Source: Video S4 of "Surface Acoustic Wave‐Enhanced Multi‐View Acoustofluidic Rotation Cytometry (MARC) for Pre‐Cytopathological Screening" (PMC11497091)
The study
The authors build a microchannel device in which two opposing transducers send surface acoustic waves into the fluid. The waves are meant to hold suspended cells along two lines ("cell traces") and to drive fluid streaming around them, so that a camera can record cell shape for cytology screening.

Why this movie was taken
It is part of testing how the device responds to the amplitude of its radio-frequency input. The cells are Huh7, a human liver cancer line; the methods describe paraformaldehyde-fixed cells. They are seen in transmitted light with no fluorescent marker; they appear unstained, but the caption does not say. Panels are labelled 7.5, 12.5 and 17.5 Vpp (peak-to-peak input voltage), left to right. Only the left panel is visible in the first frame; all three are visible in the last. Each panel shows two vertical columns of cells, the two traces. The paper describes a 20x objective and a 30 frames/s camera; playback speed is not stated. No clock or scale bar is visible.

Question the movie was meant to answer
How do the cells behave at each input voltage, and does this differ between voltages or between the two columns?

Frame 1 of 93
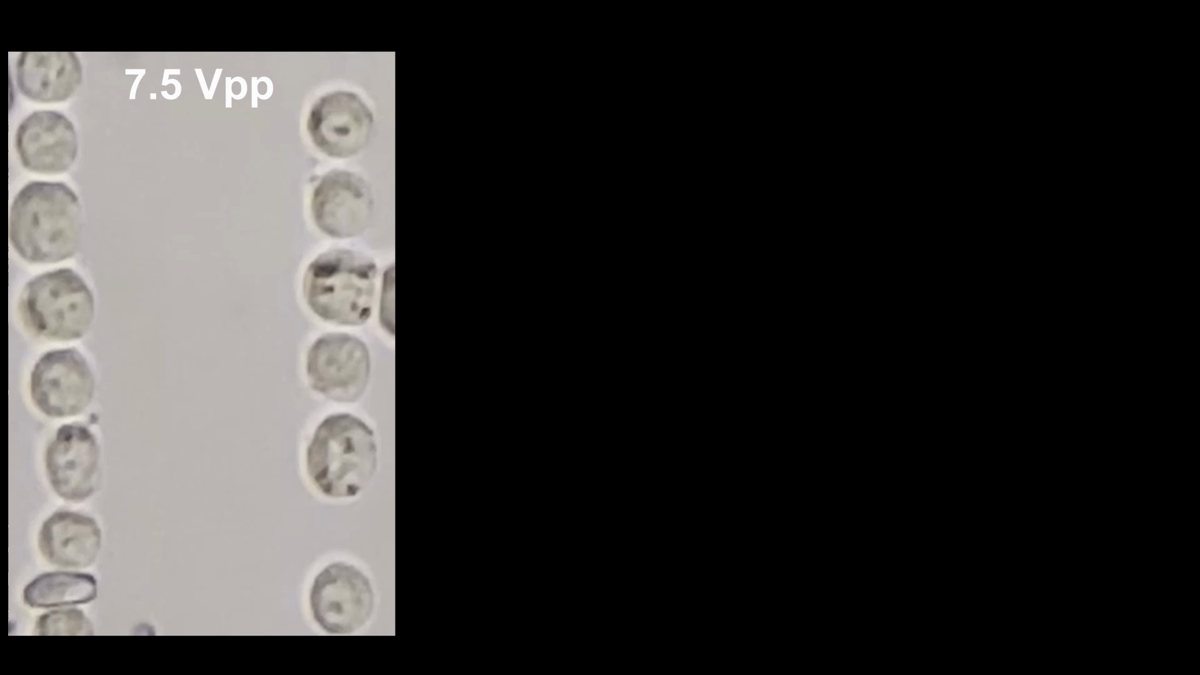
The suspended Huh7 hepatoma cells are lined up as two single-file rows at 7.5 Vpp, as expected if the sound field is holding them. Cells are generally denser and stiffer than the medium, so acoustic radiation force typically pushes them toward pressure nodes, while streaming drags on their surfaces and can exert a torque. If the cells are fixed, as the methods indicate, cross-linked protein has stopped their motility and signalling, and any movement will be passive.

Most cells are rounded, as liver cancer cells become once detached, but they differ in size. Cells in the left row sit almost touching, and the row bends slightly; the right row has a clear gap near its lower end. One narrow profile low in the left row could be a flattened cell seen edge-on, or a fragment.

Refractive and absorbing structures give the unstained-looking cells their contrast. Several carry dark inclusions near the periphery, especially two in the right row; these may be lipid droplets or condensed material, but nothing here identifies them. Their uneven placement makes them natural landmarks for rotation. One still frame cannot show whether the cells are turning, and the higher voltages have not yet appeared, so the effect of drive is still open.

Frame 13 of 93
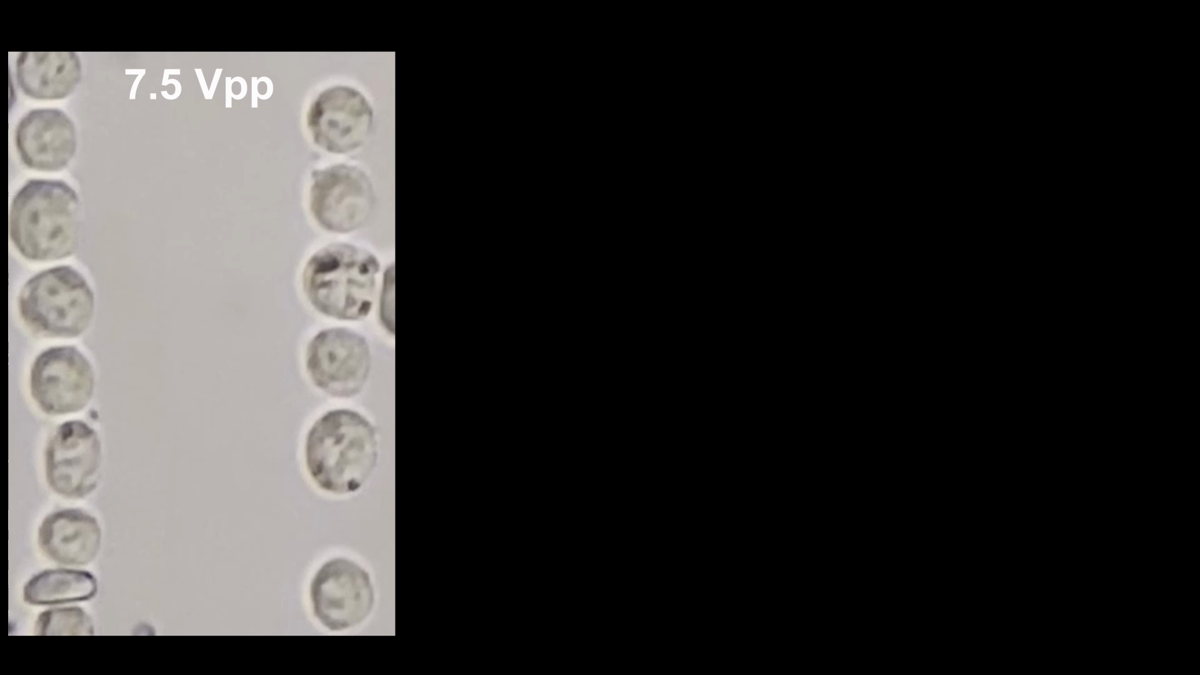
The held Huh7 cells turn slowly at 7.5 Vpp while the two rows keep their order and spacing. In the uppermost complete cell of the right row, a single dark central spot gradually gives way to two, and in the large cell above the gap the inclusions near the lower rim rearrange. Outlines barely change, so these look like different faces of the same body. Fixed contents should not rearrange themselves, which favours streaming torque, although a small shift in height could also alter what is in focus. The clip gives a new picture only about every third frame and repeats it in between, so the cells may have turned faster than they appear to here.

The turning is small and uneven: the heavily marked right-row cell keeps its main inclusions in place, and the left row shows subtler changes, such as spots drawing together in its fourth cell. The right row also creeps less than a tenth of a cell diameter along its length and the left hardly at all, probably carried by residual flow. The narrow profile stays narrow, so its identity is unresolved.

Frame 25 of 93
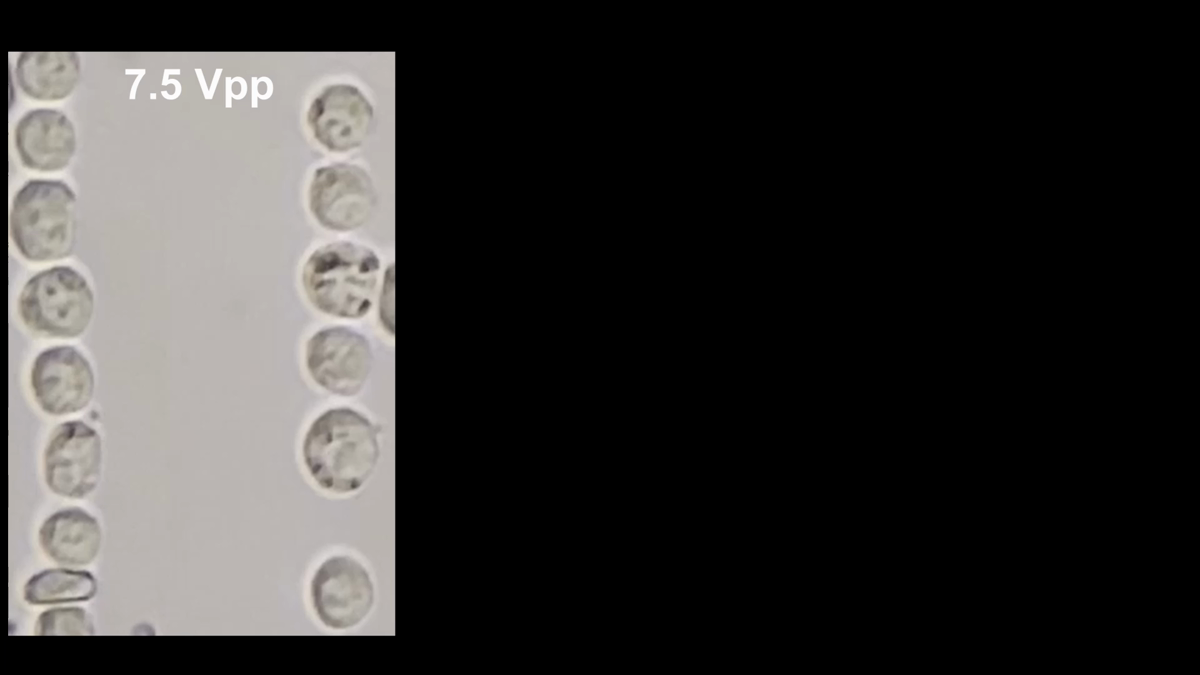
The Huh7 cells keep turning slowly and gradually at 7.5 Vpp, and the pattern now suggests rolling out of the image plane rather than spinning flat like a wheel. In the large cell above the gap, an inclusion emerges between the two sets already on the lower rim, a dark spot sharpens inside, and a smooth, rounded region, possibly the nucleus, becomes clearer. Its neighbour above loses its central spot to a streaky texture. In-plane spinning would carry the same marks around the rim together; here, some hold position while others appear or fade. A small change in height remains possible.

The turning is still unequal. The heavily marked cell keeps most of its pattern, and left-row changes are smaller, mainly a rearrangement of spots in the fourth cell. Local streaming, cell shape and neighbour contact could all set how easily each cell rolls. Both rows stay held, with only slight further creep in the right one.

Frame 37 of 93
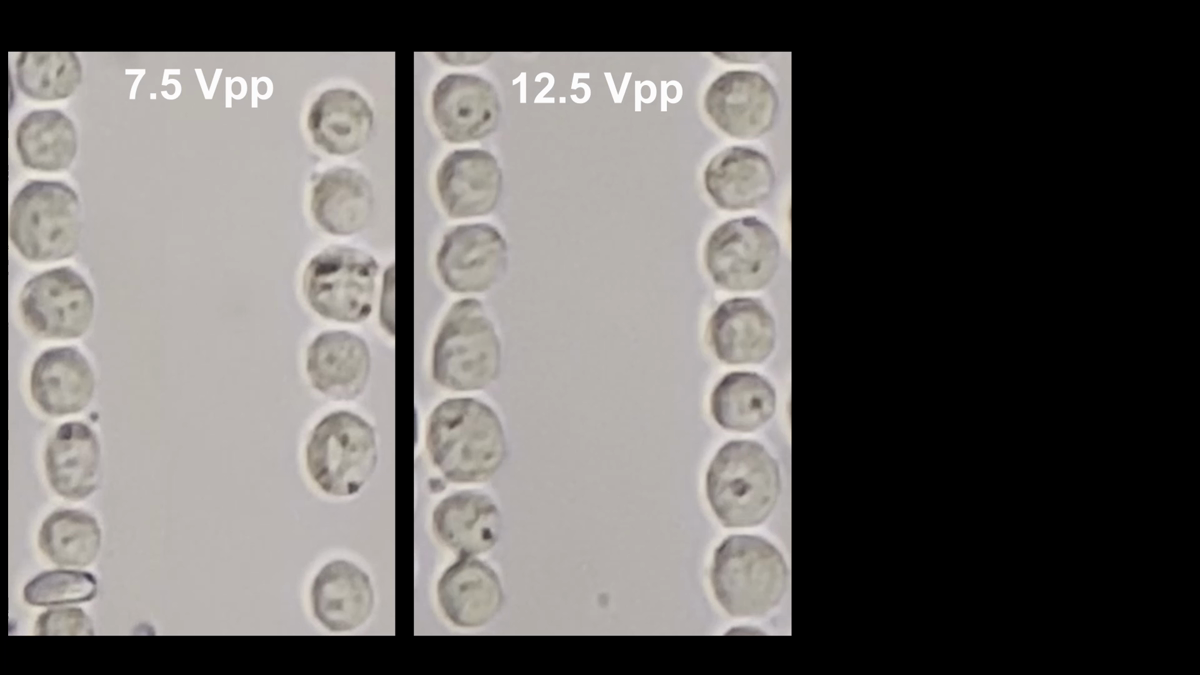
At 12.5 Vpp, in a panel that opened at frame 32, the Huh7 cells are held in two close-packed rows and turn visibly within only a few frames. In the top complete cell of the left row, a dark inclusion moves from the gap-facing rim toward the middle as another mark appears near that rim. In the right row, the sixth cell gains a dark central spot, and the third changes its internal texture while its outline stays much the same. Marks crossing a cell or emerging inside it suggest rolling out of the image plane, probably from stronger streaming torque, which typically rises steeply with drive. A shared direction within each row is not yet clear, since near and far faces are hard to tell apart.

At 7.5 Vpp, turning stays slow, but just before the new panel opens the left row's third cell squares off, showing a sharp flat side toward the gap, as a one-sided cell would when it rolls edge-on. The clip then restarts at frame 32: every cell jumps back to its first view, including the single spot in the top right-row cell. That jump is not rotation.

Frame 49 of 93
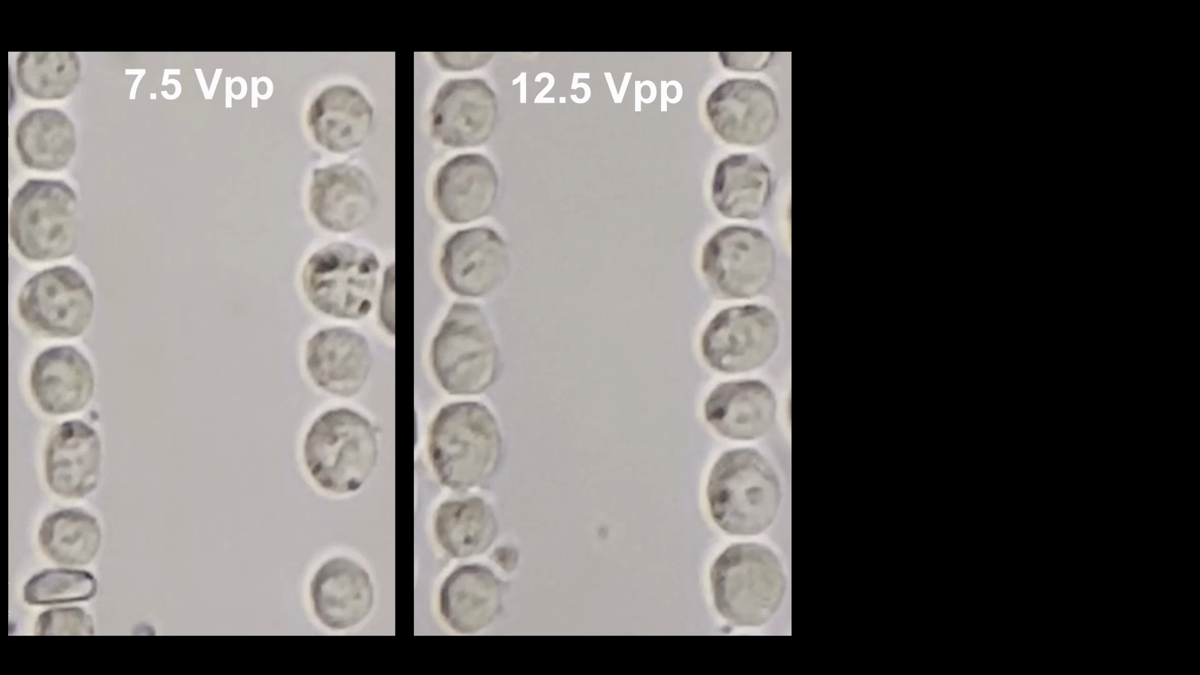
The Huh7 cells at 12.5 Vpp are rolling about an axis close to the line of their row, which settles the direction left open earlier. In the right row, the fifth cell's dark inclusion crosses from the outer half to the gap-facing rim, and the sixth cell's central spot follows the same way. In the left row, marks in the top complete, fifth and sixth cells shift away from the gap. If all lie on the same face, both rows turn in the same sense; marks on opposite faces would reverse that.

The left row's pear-shaped cell keeps its taper while its texture changes, as expected when it rolls about its long axis. A small particle slips between neighbours into the gap, opposite to that row's marks, probably carried by streaming around the row. Rates still vary: the third left-row cell keeps its streak.

At 7.5 Vpp, the cells repeat their first slow changes, supporting a restarted clip rather than new evidence.

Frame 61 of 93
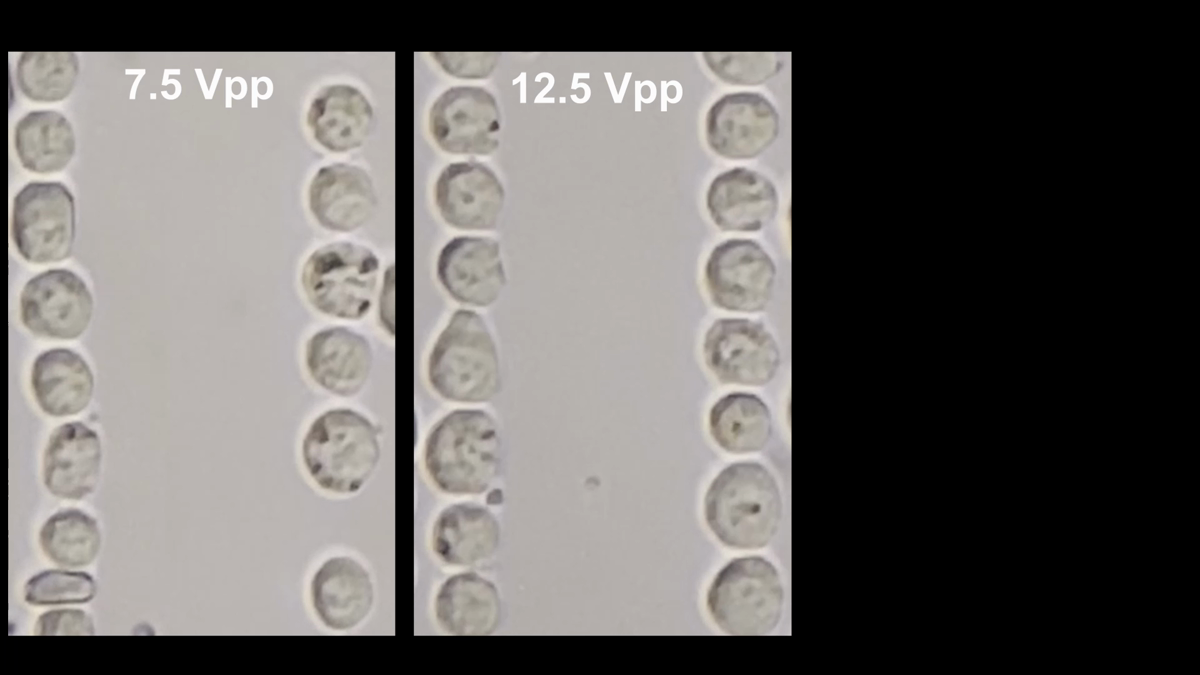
At 12.5 Vpp the Huh7 cells roll through roughly a third to a half of a turn in this interval, sweeping marks across most of their visible width. In the left row, the top complete cell and the fifth carry dark inclusions from the outer side to the gap-facing rim, opposite to their earlier drift. The torque need not have reversed: a mark that rolls off one face should return along the other. The right row's sixth cell supports this, as two of its marks approach and pass each other, as expected for near and far faces of one transparent, rolling body. No cell has clearly repeated its whole pattern since the panel opened, so a full turn takes about as long as this clip or longer.

The left row's third cell, slow earlier, turns edge-on as a half-disc with a flat gap-facing side, then rounds out again. This suggests a rigid, one-sided cell, not a deforming one.

A second particle emerges between the left row's fifth and sixth cells as the first slips back and fades, consistent with streaming around the row. At 7.5 Vpp, the cells turn far less over the same frames, though that clip refreshes only about every third frame.

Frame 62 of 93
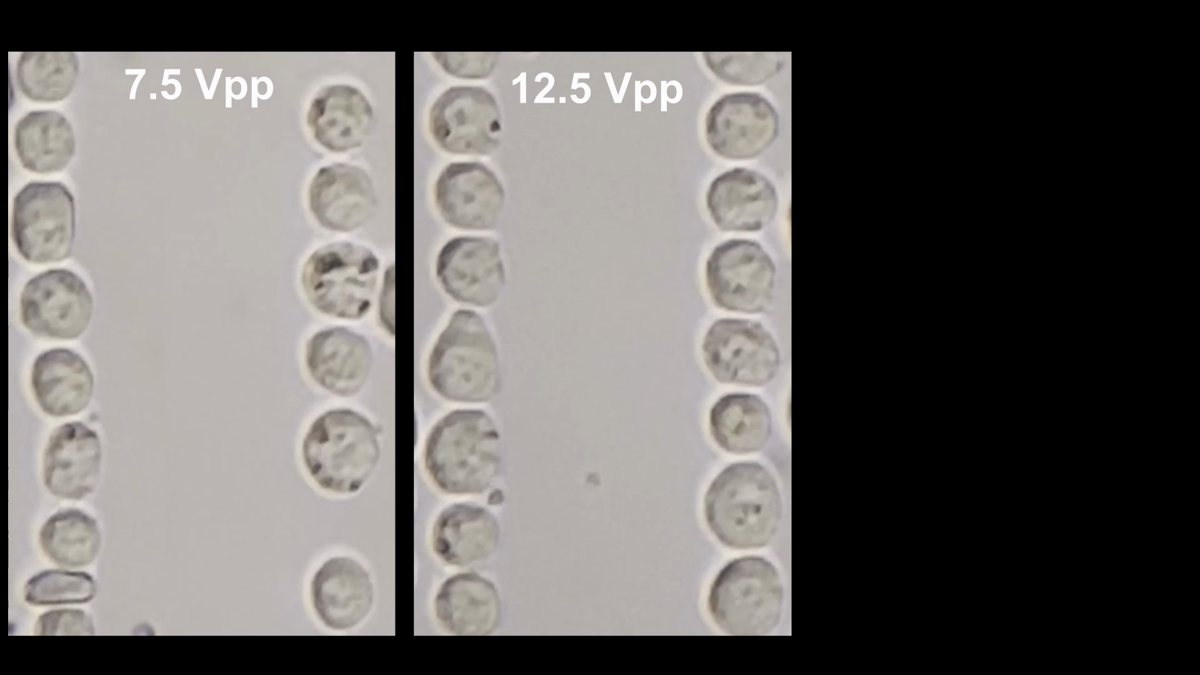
The Huh7 cells at 12.5 Vpp continue rolling in place, advancing only a small step over this single frame. In the left row's fifth cell, the dark inclusion on the gap-facing side edges outward and narrows, as a mark should when it reaches the rim and is seen more edge-on. The top complete cell keeps its rim spot while a second inclusion darkens nearer its outer side. In the right row's sixth cell, a second mark sharpens below the first, and the fifth cell's central spot becomes more diffuse. With outlines nearly unchanged, inclusions are probably passing through focus, not being remodelled.

A step this small is what steady rolling predicts. At a third to a half of a turn in twelve frames, one frame is only about 10 to 15 degrees, and marks near the rim or the axis shift least.

The particle beside the left row barely moves, while one in the open gap drifts slightly along the rows. At 7.5 Vpp the same picture is simply held, so it says nothing about turning.

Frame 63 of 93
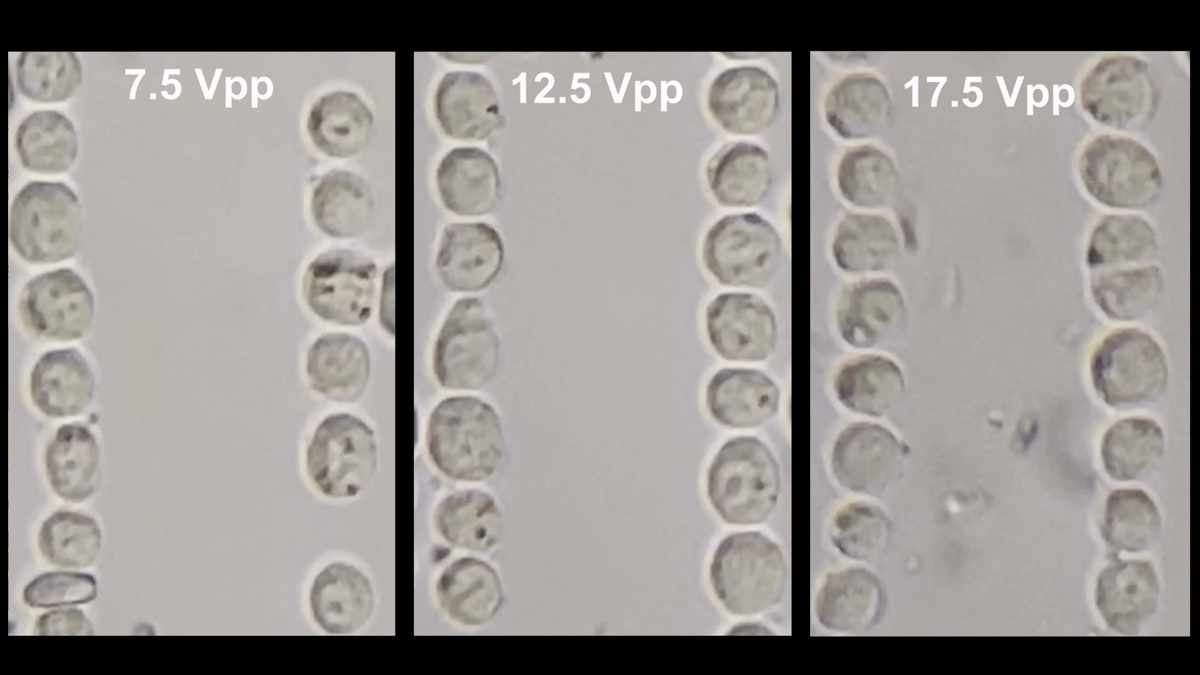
At 17.5 Vpp, the Huh7 cells are still held in two rows, so the highest drive has not scattered them, but this first view cannot show how fast they roll. The third and fourth complete cells of the right row meet along a flat interface within one shared, rounded outline. They are probably a doublet, either recent division siblings or cells that stuck together; if fixed, they probably flattened against each other beforehand.

Many cells in both rows carry a dark crescent on the same image side, facing away from the gap in the left row and toward it in the right. Oblique lighting could add to this, so only compact inclusions, such as the doublet's dark corner, are safe rotation landmarks. Debris lies in the gap, some of it blurred, probably at other heights, and could trace streaming once it moves.

Every cell at 7.5 and 12.5 Vpp changes abruptly as this panel opens, consistent with another restart rather than rotation.

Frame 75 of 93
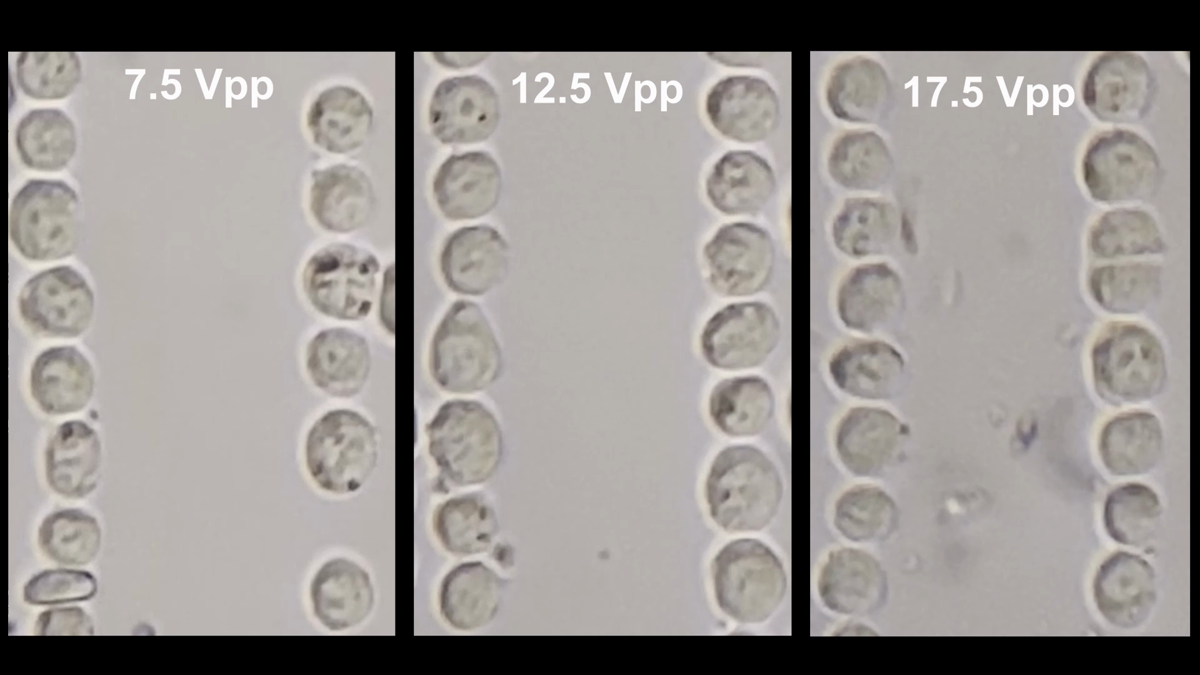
At 17.5 Vpp the Huh7 cells stay held but roll markedly faster, with internal patterns replaced within a few frames. The best timer is a speck on the left row's sixth complete cell: it leaves the gap-facing rim, bumps appear on the outer rim midway, and a speck is back near the gap-facing rim at the end. If this is one object, the cell made almost one full turn in these twelve frames. At 12.5 Vpp, the right row's fifth cell carries its inclusion only from the outer half to the gap-facing half, roughly a third of a turn; at 7.5 Vpp changes remain slight. In another surface-wave channel, streaming speed is taken to rise with voltage squared (PMC9077511). That predicts about a twofold increase from 12.5 Vpp; the cells show that or a little more.

The doublet's interface stays edge-on while its dark corner disappears, as expected for rolling about the row axis. Low in the right row, a small particle passes between two cells to the row's outer side, so loose material circles the row as well. Both rows roll, but their relative direction is unresolved. The gap debris stays put, so it is probably stuck to a channel wall and cannot trace streaming as I had hoped; the rows creep slightly past it.

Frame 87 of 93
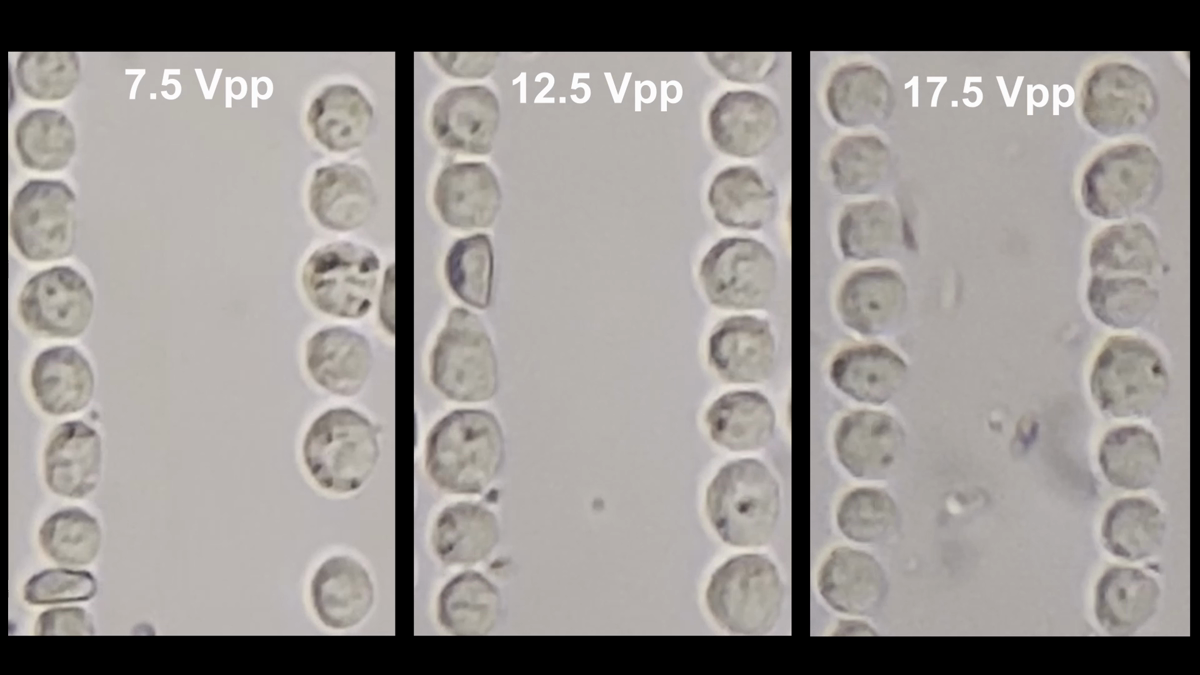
At 17.5 Vpp the Huh7 cells keep rolling quickly while held, and the doublet now completes a full turn. The dark mark that sat on the gap-facing rim of its upper partner when the panel opened returns there at frames 78 and 79, about 15 frames later, projects briefly and disappears; a speck then shows on the outer rim. The partners' interface stays edge-on even as the pair's outline narrows and widens again, so they probably turn as one rigid, uneven body about the row axis.

Whole cell patterns now repeat, which times both rows: about 14 to 15 frames per turn on the left and 15 to 16 on the right. The left row is therefore slightly faster, perhaps because streaming is a little stronger there or its cells meet less drag. The particle low in the right row returns to the outer side in step with the cells, so it may be stuck to one of them. Without knowing which face each mark is on, the rows' relative direction remains open.

The fifth left-row cell alternates between pointed and rounder profiles, as a non-spherical cell would. At 12.5 Vpp the third left-row cell becomes a half-disc again, but this repeats the earlier clip rather than adding independent turns. Likewise, at 7.5 Vpp the slow changes are replayed.

